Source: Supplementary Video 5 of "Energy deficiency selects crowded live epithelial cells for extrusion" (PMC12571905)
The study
The authors film cultured epithelial monolayers and mouse lung slices to ask what determines which cells leave a crowded layer (extrusion, in which a cell is squeezed out apically). They alter medium osmolarity, ion channels and cell energy.

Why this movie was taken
It is the treated half of a pair; Video 4 shows a monolayer in isotonic medium. Here MDCKII cells (dog kidney epithelial line) are filmed after incubation in 20% hypertonic medium (the methods use D-mannitol to raise osmolarity). The protocol is 10 min isotonic, 10 min hypertonic, then return to isotonic; it is unsure whether the clip includes the hypertonic step or only the time after it. Single panel, greyscale phase contrast, no fluorescent marker. The printed clock is h:min, 00:00 to 01:18. The caption says one image per minute, but about 392 distinct frames suggest roughly 12 s apart; the methods give 10 s for such live experiments. No scale bar.

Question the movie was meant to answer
Does exposure to hypertonic medium change the shape of cells in the monolayer or how many leave it, and if so when and where?

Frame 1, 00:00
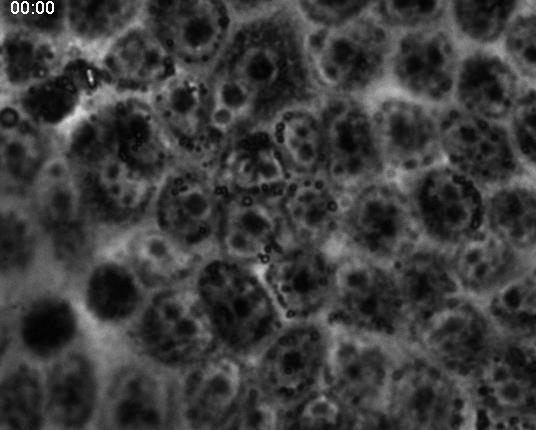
This MDCKII epithelium is a sheet of kidney cells, each sealed to its neighbours by tight and adherens junctions, which link to a contractile actomyosin belt. In other work, such layers keep their density steady by squeezing surplus cells out apically while neighbours close in beneath, so the barrier stays intact. Cell volume is part of that balance: channels and pumps set ion content, and water follows. Hypertonic mannitol draws water out within seconds to minutes, and cells may then recover volume by taking up ions. The experiment asks whether imposed shrinkage alters cell shape or makes cells leave.

The layer is already confluent and crowded but uneven. Most cells are tightly packed, with nucleoli and small refractile granules, probably vesicles or lipid droplets, visible inside them, while one cell near the top spreads much wider around a single prominent nucleolus. Bright seams separate some neighbours, especially toward the left, which could mean narrowed cells with wider gaps or just phase halos at steep edges. Two smooth, round, dense cells at lower left may be in mitosis, or rounding up before leaving, and a dark, compact cell at upper left may be shrunken or dying. With no earlier frame, none of this can yet be credited to the hypertonic medium.

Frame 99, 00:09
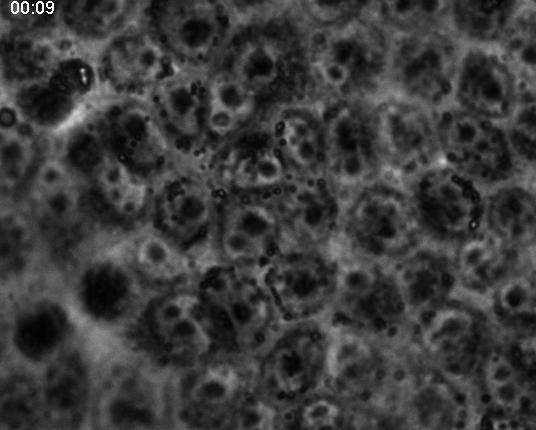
The layer is relaxing rather than expelling cells: neighbours settle back against each other, as expected if they are regaining volume. The clearest case is the dense, sharply outlined cell right of the two round cells. Over about nine minutes its interior gradually lightens to roughly twice its starting brightness, its nucleoli stand out and its edge blends into the neighbours, while the bright seam on its right narrows. Several other dense cells lighten over the same minutes and the brightest seams fade across the field, so this looks like a shared response, and supports the earlier idea that some seams were real gaps beside shrunken cells. Probably, ion uptake (in other cells, through NKCC1 and Na⁺/H⁺ exchange) or a return to isotonic medium is drawing water back in. A slow focus shift could also soften edges everywhere, so volume recovery is not proven.

The two round cells stay round, neither dividing nor leaving. At upper left, the small body against the dark, compact cell swells into a smooth sphere, possibly a bleb or a dying cell. No extrusion is visible yet.

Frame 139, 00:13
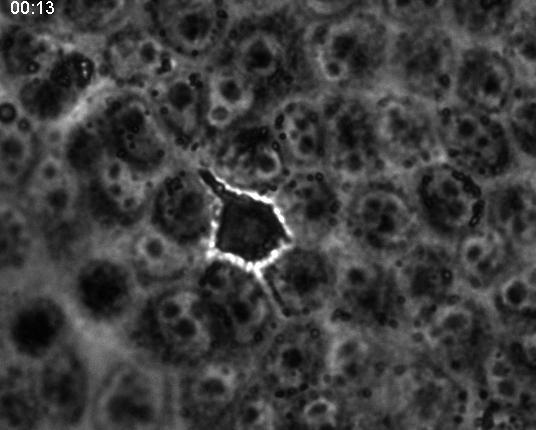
One cell in the middle of the layer has abruptly changed state while its neighbours hold theirs, so this is a cell-specific event rather than a uniform osmotic response. Until 00:12 it looks ordinary, with two clear nucleoli. Within about a minute it becomes a dark, angular polygon, its nucleoli are lost from view and a bright, beaded rim traces its contacts. A dark spur runs between neighbours at its upper left, and the seam below brightens.

Sudden water loss could do this: ions leaving through K⁺ and Cl⁻ channels would draw water out, concentrating the cytoplasm while surviving junctions hold the corners. The rim would then be phase halo at newly steep edges or fluid-filled clefts. Rapid death, or a cell already lost and leaving a gap, remain possible, though no body is seen lifting away.

The layer's recovery is therefore not universal. If medium changed near 00:10, this cell responded far more strongly than the rest. The two round cells remain.

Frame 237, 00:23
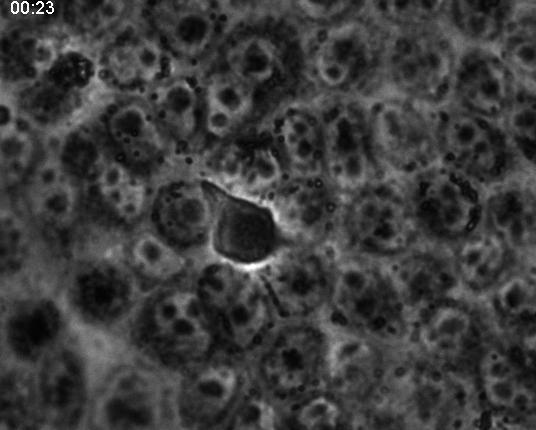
The shrunken cell is probably moving from sudden volume loss into early extrusion, while its neighbours keep their shape and granular interiors. The fast phase comes first: by 00:15 the bright, beaded rim has thinned to a smooth line, suggesting that neighbours have resealed against the cell or that its edges have become less steep. A paler centre, probably the nucleus, appears by then and darkens again by about 00:20. This makes an empty gap, which the last note left open, unlikely.

The slower phase is rounding. The angular outline becomes a smooth teardrop, its right corner drawing into a short point by 00:23 while the upper-left spur still reaches between neighbours. Remaining adhesions probably anchor both. In other epithelia, actomyosin in the leaving cell and a ring in its neighbours drive this contraction. The body now looks greyer and softer, as if rising out of focus, but it has not detached, so a dying cell rounding in place remains possible.

The two round cells do not divide. They pale a little at their edges, granules become visible in the right-hand one, and the bright gap between them dims, so they are probably flattening slowly.

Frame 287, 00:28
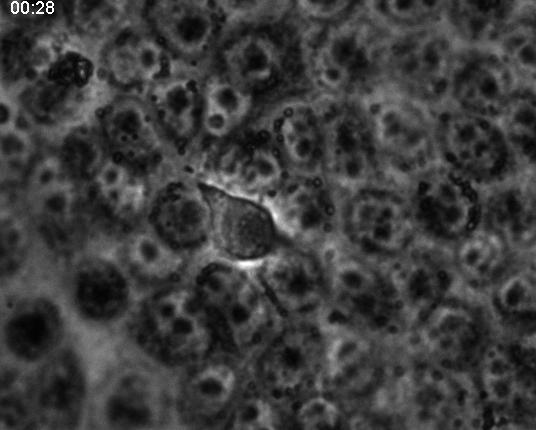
The shrunken cell is losing optical density in place, so extrusion has paused or has not truly begun. Its interior pales gradually from about 00:24, and by 00:28 fine granules are visible in a grey body whose left side merges softly with the neighbour. The edges facing its upper-right and lower neighbours stay sharp and bright, and both tapered points still reach between cells, so it probably keeps some adhesions.

Two opposite processes could explain this. The cell may be taking up ions and water, diluting its cytoplasm, although its outline does not clearly expand. Alternatively, its membrane may be failing and leaking protein, as in necrosis; thinning would also reduce contrast. Phase contrast alone cannot separate these. The granules becoming clearer weakens my earlier suggestion that the body was rising out of focus.

Neighbours neither close beneath it nor visibly change shape, and the two round cells remain undivided. No cell has left the layer.

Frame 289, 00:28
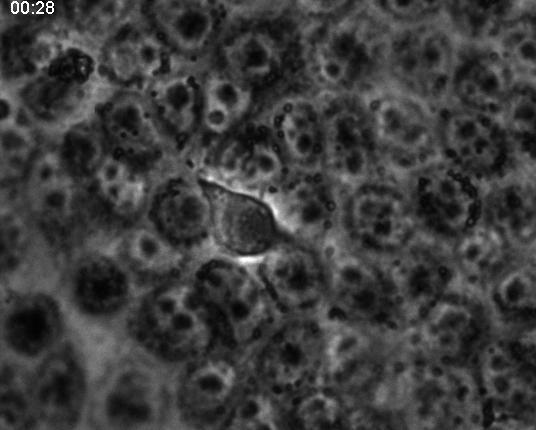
The shrunken cell stays where it is, still embedded among its neighbours, and nothing decisive happens within this same clock minute. Its upper-right and lower edges remain steep and bright, and both tapered points still reach between cells, so it probably keeps some adhesions. The whole layer shifts together by a small amount, which is stage drift rather than cell migration.

Inside the cell, a rounded darker region, probably the nucleus, is slightly easier to tell from a paler, granular band of cytoplasm on the side facing the round left-hand neighbour. The difference is small and could be focus. If real, the retained compartments and smooth outline argue against gross disintegration, but they do not separate gradual water uptake from a membrane that leaks slowly.

Neighbours neither stretch toward the cell nor close beneath it, and the two round cells stay undivided. Extrusion has not visibly advanced.

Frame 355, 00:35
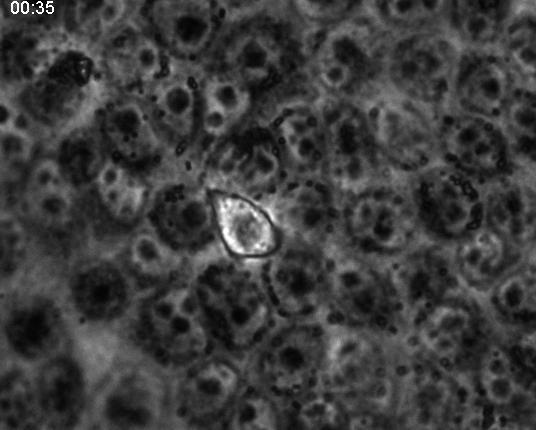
The shrunken cell now enters a faster phase of probable extrusion, gathering itself into a compact, taller body and letting go of a neighbour. Little changes until 00:31. By 00:32 a sharp, dark margin separates it from the round left-hand neighbour, where the two had merged. Its cytoplasm then brightens around a greyer, rounded nucleus, steeply from 00:33 to 00:35. In the same last minutes the right-hand point withdraws and disappears, suggesting that this adhesion has released, while the upper-left point persists but is shorter.

In phase contrast, a thickening cell can turn from dark to bright, so this corrects my earlier reading: the paling from 00:24 was more likely the start of heaping upward than dilution or leakage. Actomyosin contraction probably drives it, although swelling in a dying cell remains possible. The halo outside it also fades, perhaps as neighbours close up, but they show no clear stretching. The cell has not detached, and the two round cells persist.

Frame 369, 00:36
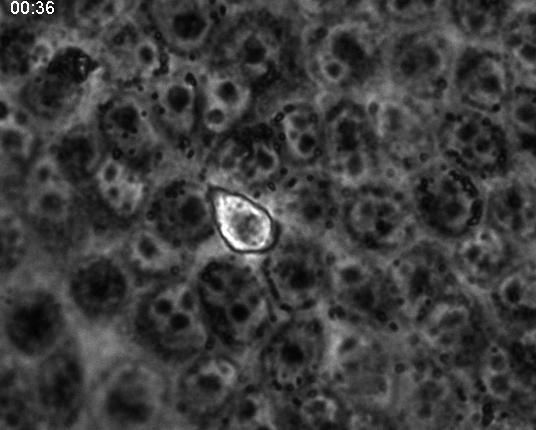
The extruding cell keeps heaping up, but slowly, and it is still tethered. Over about a minute its cytoplasm brightens a little further around the greyer central region, probably the nucleus, and its right side rounds slightly where the point withdrew. Its outline barely shrinks. That pattern fits a body gaining thickness more than losing area, probably as cortical actomyosin pulls it together, though osmotic swelling of a dying cell could look similar in phase contrast.

The upper-left point still reaches between neighbours, so probably one anchoring contact remains there, while a continuous dark margin now bounds the rest of the cell. The neighbours keep their shapes and positions relative to one another, and the granule-lined contact running away below the cell stays in place, so nothing yet shows them stretching in beneath it. The two round cells are unchanged. No cell has left the layer, and this remains the only one clearly on that path.

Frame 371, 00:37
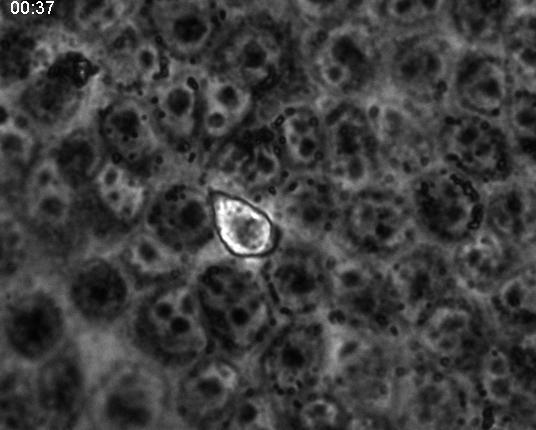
The extruding cell barely changes in this minute, so the rapid heaping of 00:33 to 00:35 has levelled off rather than carried straight through to release. Its body stays bright and thick around the greyer central region, probably the nucleus, and it keeps the same teardrop outline. The upper-left point still reaches between neighbours, so the cell probably remains anchored there. A broader dark crescent persists along its lower-right flank, where the other point withdrew; it may be a steep or overhanging edge, or a thin remnant of the cell still in the layer.

The pause suggests that shape change in the cell alone is not enough to free it. In other epithelia, completion also needs neighbours to contract and close in beneath, but none visibly stretches or moves toward it here: the whole layer shifts together, as stage drift would produce. The cell is still in place, and the two round cells remain undivided.

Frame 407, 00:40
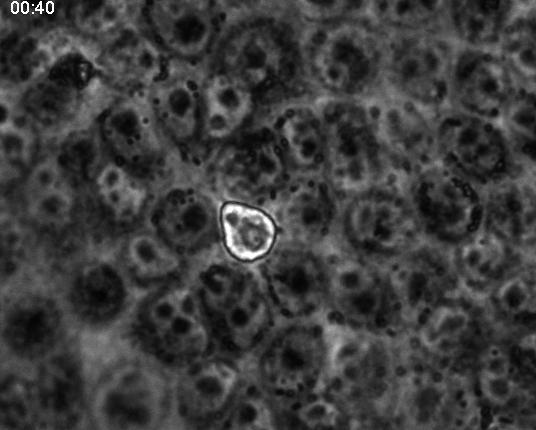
The extruding cell leaves its plateau and lets go of its last visible anchor, rounding into a nearly free body. The dark crescent on its lower-right flank goes first, fading by 00:38, so it was probably a transient steep edge or trailing remnant. The upper-left point then draws back steadily, and by 00:40 it is a blunt corner. A thin, sharp margin now surrounds the whole cell; a tiny nub on its right edge may be a residual tether or bleb. Adhesion loss plus cortical actomyosin tension would produce this rounding.

The nucleus becomes a clearer, rounded compartment, and a dark spot, perhaps a vacuole, appears near the retracting corner, so the cell has not grossly disintegrated. Grey, gap-free texture fills the space the point vacated, consistent with neighbours spreading or already lying beneath, although none visibly stretches. The cell remains in place, so extrusion is advanced but not complete, and the two round cells persist.

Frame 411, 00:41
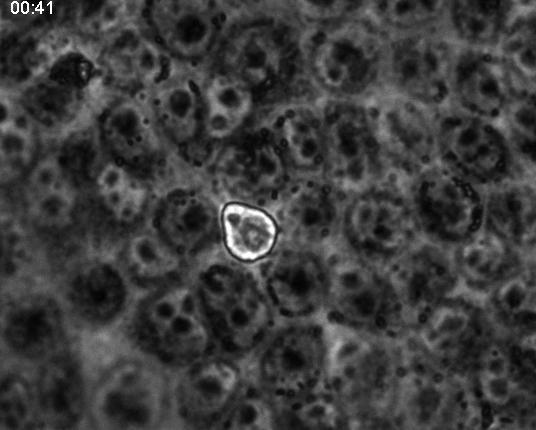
The extruding cell pauses again, now as a compact body that has rounded but not come free. Over this minute it keeps the same blunt upper-left corner, size and brightness, and the small nub on its right edge stays put. A nub that neither grows nor retracts looks more like a lingering tether than an active bleb, though a minute is too short to be sure. The dark spot near the corner and the greyer nucleus also persist, so the cell still holds its compartments and shows no sign of bursting.

Advance has so far come in bursts separated by plateaus, which would fit stepwise loss of adhesions under steady cortical tension, but that is a guess. Around it, the granules in neighbouring cells shift individually, most clearly beside the cells above, suggesting ongoing vesicle or droplet transport in living cells. Those neighbours show no clear stretching toward the extruding cell, and the two round cells at lower left remain.

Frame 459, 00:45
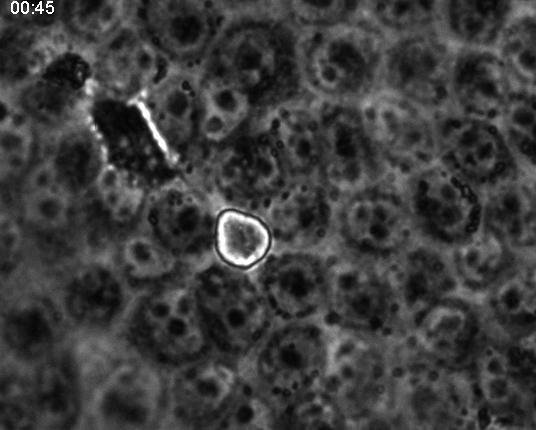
A second cell has abruptly entered the dark, angular state that preceded the first cell's rounding, so this looks like a repeatable programme that individual cells trigger at different times. It lies up and left of the extruding cell and looks ordinary until 00:45. Within that clock minute it darkens, its nucleolus is lost from view, and bright specks stand out inside. A straight bright seam opens along its right neighbour and a beaded rim lines its left side. Sudden ion and water efflux would probably do this, with remaining junctions holding its corners; rapid death is still possible. Coming about 32 minutes after the first, it weakens my suggestion that a medium change near 00:10 was the direct trigger.

The extruding cell finishes smoothing more slowly: its dark spot and right-hand nub fade by about 00:43, fitting loss of a last tether, and its nucleus becomes a more even grey. It remains in place, and neighbours of both cells show no clear stretching.

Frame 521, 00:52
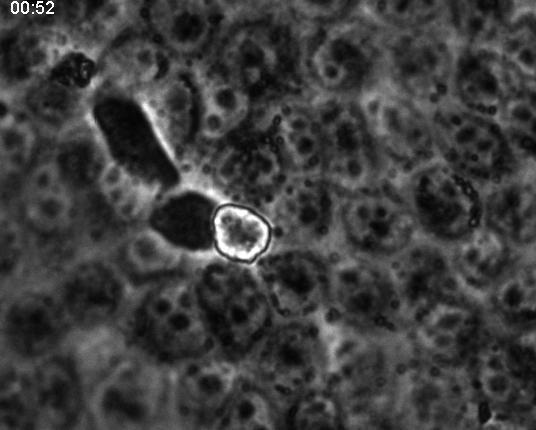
The extruding cell's left-hand neighbour has become the third cell to enter the dark state, so the response now involves three cells in a row. It still shows its nucleolus and granules early in 00:48, but within about that clock minute it turns evenly dark and the nucleolus is lost from view. By 00:50 its outline is smooth and a bright seam lines its upper right. Sudden ion and water loss remains the likeliest cause, though no beaded rim is caught this time. This clustering suggests local coupling, perhaps changed tension or a signal from the departing cell, but chance or a damaged patch could also explain it.

The second cell repeats the first cell's early course: its beaded rim and internal specks fade by 00:48, then its angular outline smooths into an elongated body with a tapered lower end, probably still anchored. The extruding cell broadens slightly toward its darkened neighbour and becomes patchy and faintly lobed, possibly from swelling, early blebbing or degeneration. The two round cells have paled and spread until the bright gap between them is nearly gone, so they probably now touch. No cell has left.

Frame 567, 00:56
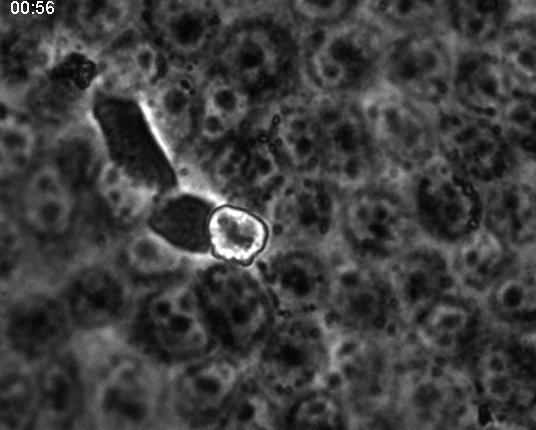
The third cell is moving into the slower stage that the first cell passed through, while the second lags. The third cell's dense interior pales to a faintly granular grey from about 00:54, roughly 6 minutes after its collapse against about 11 in the first. The second cell, though it collapsed earlier, shows only faint granules and hardly lightens, so time since collapse alone does not set the pace. The third does not clearly expand, so early thickening seems likelier than volume recovery, though water uptake or slow leakage remains possible. Both still taper between neighbours, so some adhesions probably hold. The second cell's upper end becomes squarer, suggesting that contacts there still pull on it.

The extruding cell shifts slightly over the edge of its darkened left-hand neighbour, and its lower margin becomes lobed, with a small bulge. Cortical blebbing in a loosely held body would explain this, but it changes too slowly to separate from degeneration. The cell to the right of the second one loses its dark curved margin, perhaps as it flattens toward the shrunken cell or through focus. No cell has left.

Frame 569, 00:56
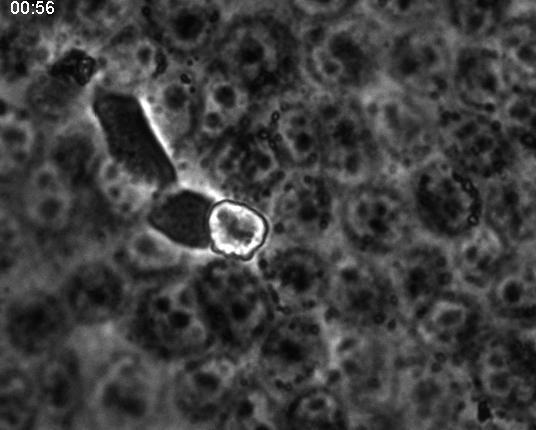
The layer holds its state within this clock minute, with three neighbouring cells at two stages of the same probable programme and none released. The whole sheet shifts together, which is stage drift rather than migration. The two dark cells keep their tapered ends, faint granular grey and bright upper-right margins, so they are probably still anchored and have not yet begun the steep brightening that marked the first cell's heaping.

The extruding cell still rests against the edge of its darkened left-hand neighbour. Its small lower bulge persists and at most flattens slightly, so a slow cortical bleb remains possible, but this change is too small to separate from focus. A continuous margin and a distinct greyer interior argue against bursting. Surrounding cells keep visible nucleoli and granules and do not visibly stretch inward, so closure beneath the departing cell remains undemonstrated.

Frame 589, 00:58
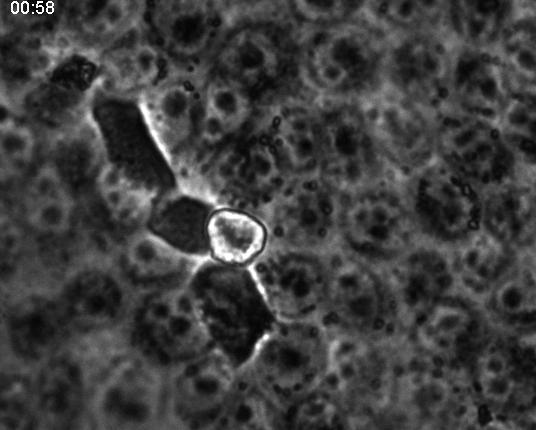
A fourth cell, just below the extruding one, has suddenly entered the dark, angular state. It looks ordinary into early 00:58, with a clear nucleolus; then its borders darken and sharpen while its nuclear region is still visible, and within that clock minute the whole cell turns dark. The granule-lined contact on its right becomes a bright, beaded seam, and a sharp corner stays pulled out between two neighbours. Rapid ion and water loss would probably produce this, with surviving junctions holding the corners as edges steepen; rapid death remains possible.

Both later collapses beside the extruding cell strengthen the case for local coupling, though other neighbours touching it keep their nucleoli, so contact alone is not enough. The extruding cell's lower bulge flattens by about 00:57, leaving a smoother margin; this favours a retracting bleb or lost tether over progressive breakdown. The second and third cells barely change, and none has left.

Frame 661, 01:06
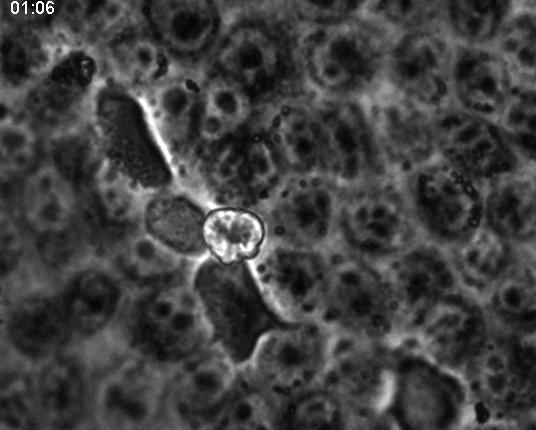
A fifth cell has collapsed well away from the cluster, several cell widths below and right of it, so contact with the departing cell cannot be the only trigger. It looks ordinary at 01:02; during 01:03 its periphery darkens inside a bright, beaded rim, but its centre, probably the nucleus, stays pale, so its collapse looks milder or differently shaped than the others. By 01:06 the rim is smoother, with a wide bright crescent along its left flank. My local-coupling idea now explains the cluster at best; scattered cells probably reach some internal threshold for ion and water loss.

The fourth cell repeats the smoothing step: its beads fade by 01:01, and its right corner becomes a long spur between concave edges, as expected if a contracting body is still anchored. The third cell pales steadily from about 01:04, rounds to an oval and gains a thin dark margin about 18 minutes after collapse, close to the first cell's timing before heaping. The second stays dark.

The two round cells now lie against each other with no bright gap, as spreading neighbours would. The extruding cell becomes clefted, with a notched lower margin, so degeneration is again as plausible as blebbing. None has left.

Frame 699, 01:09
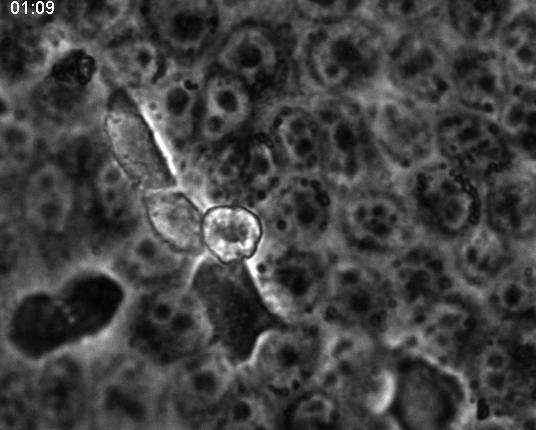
The two round cells at lower left collapse together: still granular early in 01:08, they darken within that clock minute and by 01:09 form one dense, two-lobed body with bright specks at the waist. They were not quiet beforehand. Over the first 50 minutes they paled, spread and met, which would fit daughters flattening after a recent division, though this is a guess. The specks lie along their contact, like the beads at other cells' rims, and so favour two cells. Such synchrony suggests shared ions or signals, perhaps through gap junctions or an unsevered bridge between sisters; a single binucleate cell is less likely. They lie outside the cluster, further support for scattered, internally timed ion and water loss.

The third cell keeps brightening, and the second, which lagged, starts from about 01:07 as its thin dark margin sharpens. The second narrows from its left flank while a dark tip stays anchored above. Heaping thus starts roughly 17 to 24 minutes after collapse in three cells, a similar delay probably set by slow contraction and adhesion loss. The fourth stays dark and anchored.

The extruding cell's clefts partly smooth out, favouring reversible cortical blebbing over steady degeneration. None has left.

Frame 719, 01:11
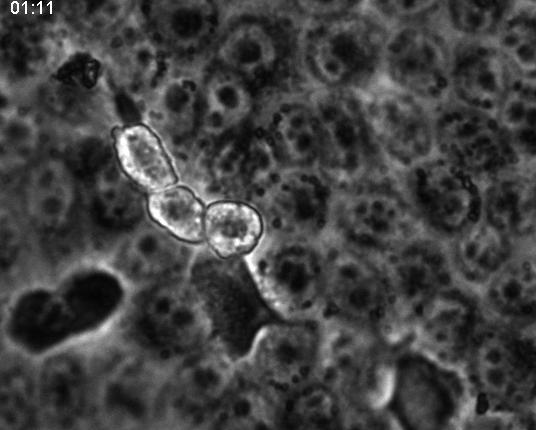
The second and third cells both reach the bright, heaped state by 01:11, but by different courses. The second brightens in a rush of about two minutes, as the first cell did at 00:33 to 00:35, while the third completes a slower climb that began near 01:04. Their cytoplasm brightens around greyer central regions, probably nuclei, and continuous dark margins enclose them. The bright seam along the second cell's right flank fades as its body shortens and narrows, probably because actomyosin is gathering it upward. Its upper end stays behind as a dark, thinning wedge between neighbours, likely a stretched anchor or a part still in the layer. Contact between the two may transmit tension, but their unequal courses fit separate internal clocks as well.

The ground the second cell gives up does not open as a gap: darker cytoplasm of its left-hand neighbour now reaches the body's new margin, so that neighbour is probably advancing or already lies beneath, although its nucleus hardly moves.

The two-lobed body loses its waist specks and smooths, repeating the early step seen in other collapsed cells, while a faint line at the waist favours two cells over one. The fourth and fifth cells barely change. All three heaped cells remain in place.

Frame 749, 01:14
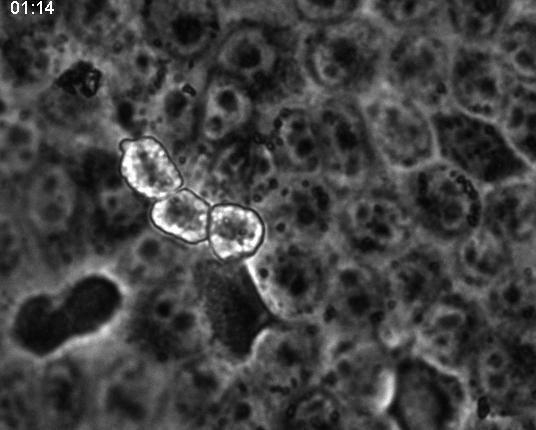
A further cell has collapsed into the dark, angular state, well to the right of every earlier one, so scattered cells keep crossing whatever threshold triggers rapid ion and water loss. It looks ordinary until early 01:14, then darkens within that clock minute, with granules still visible inside. Bright seams open around it. The seam below its pale left neighbour was already visible before the collapse, so that outline is not simply a result of the shrinkage; the contact shared by the two cells is what sharpens now.

The second cell is meanwhile freeing itself. Its dark upper wedge narrows and shortens until, by 01:14, only a small dark remnant lies apart from the body, suggesting that a stretched anchor has parted or been covered by neighbours. The cell becomes shorter and rounder under probable cortical tension, while a small bump on its upper-left edge persists, perhaps a bleb. The third cell thickens slightly.

The two-lobed body loses its waist line as it darkens evenly, perhaps because the steep contact between the two cells has flattened, and by 01:14 its right lobe is just beginning to pale. None has visibly left.

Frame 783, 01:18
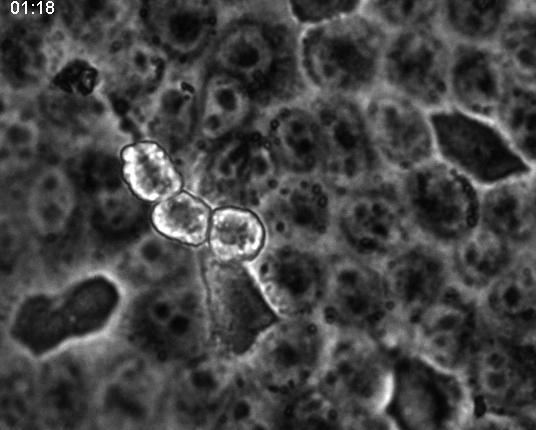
The fourth cell is now entering the step that came before heaping in the first, about 19 minutes after its collapse. From about 01:17 a thin dark margin appears along its left side, where it had merged with its neighbour, and its interior pales and turns granular. This supports a similar delay in different cells, probably set by slow contraction and adhesion loss. The two-lobed body keeps the paling it began near 01:14, only about 6 minutes after collapse and so sooner than the first cell's 11, while its left lobe becomes more angular.

Another cell collapses at the top edge in 01:18, exposing a bright, beaded seam along the neighbour below. The far-right cell darkens further, loses its visible granules and draws in between sharp, still-anchored corners.

The second cell's bump merges into its outline, fitting a retracting bleb. A thin, beaded strand now reaches its upper end, so my earlier view that this anchor had parted was probably premature.

The clip ends with dispersed, asynchronous shrinkage and no visible release; without an isotonic baseline here, mannitol's role stays unproven.

